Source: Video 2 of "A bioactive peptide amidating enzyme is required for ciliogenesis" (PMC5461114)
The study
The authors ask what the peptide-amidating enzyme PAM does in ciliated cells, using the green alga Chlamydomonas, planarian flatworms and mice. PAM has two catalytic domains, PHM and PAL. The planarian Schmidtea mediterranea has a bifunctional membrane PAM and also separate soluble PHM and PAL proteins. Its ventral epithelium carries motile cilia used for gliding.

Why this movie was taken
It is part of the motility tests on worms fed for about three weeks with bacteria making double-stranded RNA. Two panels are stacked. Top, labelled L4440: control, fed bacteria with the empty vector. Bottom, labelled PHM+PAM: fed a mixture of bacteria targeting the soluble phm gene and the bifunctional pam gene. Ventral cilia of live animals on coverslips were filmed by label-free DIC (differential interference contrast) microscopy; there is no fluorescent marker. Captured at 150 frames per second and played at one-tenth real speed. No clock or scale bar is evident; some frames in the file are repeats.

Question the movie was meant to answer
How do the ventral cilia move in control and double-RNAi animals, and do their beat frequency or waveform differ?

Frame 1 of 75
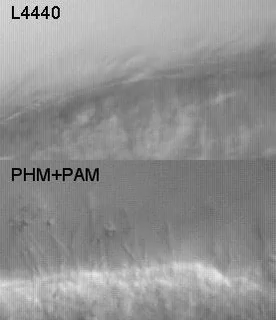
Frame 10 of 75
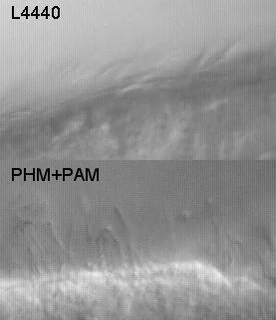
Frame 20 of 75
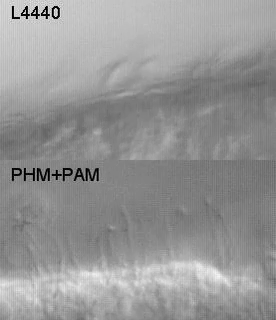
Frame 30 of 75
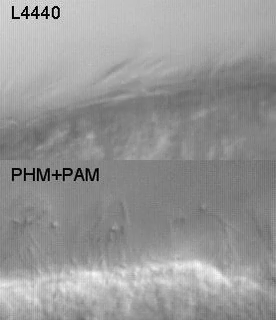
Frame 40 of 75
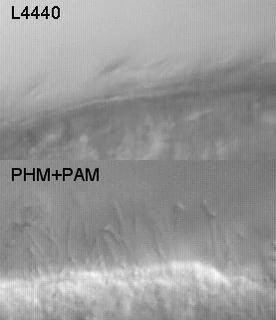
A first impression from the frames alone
The double-RNAi beat may be turned out of the viewing plane, so its amplitude may be underestimated. Seen: the far group's long shafts are distinct around frames 5-10, 20-25, 38-40 and 56-64. They are faint or blurred around 13-15, 30-35, 50 and 66-73, while moving little sideways. Inference: much of the stroke may run toward and away from the viewer, as expected if basal bodies are misoriented, the worm lies at a different angle, or the stroke is rotary. This weakens the notes' reading that the bends are simply smaller.

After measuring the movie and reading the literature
Some knockdown cilia fade each beat; depth unproven
In one enzyme-knockdown flatworm, two of four tracked dots at or near cilium tips and some long cilia fade in time with the beat while the tissue stays in focus, but the dot at the tip of the group first pointed out stays visible, so this flat view cannot tell a stroke aimed toward the camera from a cilium curling in the picture.

The test that would settle this, filming in depth, cannot be done on this file, and the nearest substitute came out against the reader's own example. When the right-hand group's long shafts fade, the dot at their tip stays as visible as before (16.3 in faint frames, 13.9 in distinct ones). A tip swinging well out of focus should dim.

What is seen. Only 30 of 75 frames are distinct, about four beats of one animal per condition. In the right group, shaft signal is higher in the reader's distinct frames than in the faint ones (0.74 against 0.55) and follows the beat weakly (p 0.035). The mid-margin shafts, also named, show no regular fading. Of four dots at or near cilium tips, two fade strongly once per beat and two do not. One fading dot runs mainly toward the body and turns dark, but keeps about half its contrast if followed; the other fades out of step with the named frames. Tissue focus is steady.

The cilia also move in-plane more than stated. The right tip runs along one oblique line, about 9 by 12 pixels, shortening by 10-14%. A straight rod would need 26-30 degrees of tilt in depth for that, but shortening goes with sideways tilt, and bent shafts are visible in several faint images. The control, whose stroke is plainly along the margin, also varies in contrast once per beat, so fading by itself is not evidence of depth.

I conclude that some axial movement somewhere is a little more likely than not (0.55), less so for the named group (0.35). Its cause is untested. Filming angle is the simplest; misplaced basal bodies are possible, since docking is impaired, but Figure 5 and the text give no basal-foot orientation and the cytosolic axonemes mostly point one way. A nearly straight tip track makes a rotary stroke less likely.

The paper calls the motion 'restricted', citing this video, without measuring amplitude or naming a viewing plane. The nearest known statement, for Tetrahymena, is that flat images are often unsatisfactory for quantifying ciliary beating. What remains new is only that this caution fits this clip. It neither restores a normal amplitude nor removes the slower beat: about seven images per beat at the clearest dot, against four in the control. The absolute rates do not match the stated frame rate.

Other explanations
1. In-plane bending or curling, with motion blur and angle-dependent DIC contrast. For: visible bent segments, tilt-linked shortening, steady right tip dot, contrast cycling in the control. Against: no significant rise of shallow energy; two dots fade. About 0.40 as the whole explanation.
2. Axial stroke from viewing geometry (part of the best reading): about 0.38. No orientation record to test it.
3. Axial stroke from basal bodies misoriented by RNAi. For: docking defects, 4 of 21 docked bodies lack a cilium against 1 of 46 in control (Table 3). Against: no basal-foot data; cytosolic axonemes mostly share one orientation. About 0.10.
4. Rotary stroke. Against: right tip path nearly linear; an edge-on circle is not excluded. About 0.07.
5. Focus drift or repeated frames. Repeats real and removed; body texture steady. Under 0.05.
6. Identity of dots: swollen tips, bends seen end-on, or stuck debris; sensory cilia also possible, their motility unknown. Not separable here.

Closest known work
Nearest: PMC12517402 (opened passages), 3D tracking of a bead at a Tetrahymena ciliary tip; states that 2D projection is often unsatisfactory for quantifying beating. Same caution; differs in organism, true z data and no knockdown.
PMC6197291 (opened passages): isolated tracheal cilia, tip height differs between effective and recovery strokes; z measured.
PMC8471803 (opened passages): human airway review; stiff reduced-amplitude and circular patterns are known classes.
PMC4799839 (opened passages): planarian basal foot sets beat direction; basis of the misorientation rival.
PMC6529398 (opened passages): review calling the remaining cilia of these worms 'dyskinetic'; no beat plane in the passages found.
PMC5852006 (abstract opening only): zebrafish lacking Pam.
The planarian outer-arm dynein work (Rompolas 2010) was not found; an id tried from memory was not in the open collection.
Left as new: only that this caution applies to this clip, with 2 of 4 dots fading at the beat frequency.

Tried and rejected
Tip dot of the named group as an axial marker: came out against. Middle dot: no fading. Mid shafts: no rhythm. Steep-to-shallow energy transfer as proof of in-plane bending: not significant. Focus drift: rejected as main cause, although the middle body region has a small rhythmic change (1.3%, R2 0.54) that may be the beat itself. Pixel-averaged spectra and whole-region autocorrelation: uninformative for the RNAi right group. Dot tracking in faint phases jumps to neighbours, so path shapes use bright frames. Absolute rates: control 4 images per beat (37.5 Hz at 150 fps), RNAi about 7 at the best dot (21.4 Hz), against the paper's 26 and 17 Hz, so the time base is uncertain.

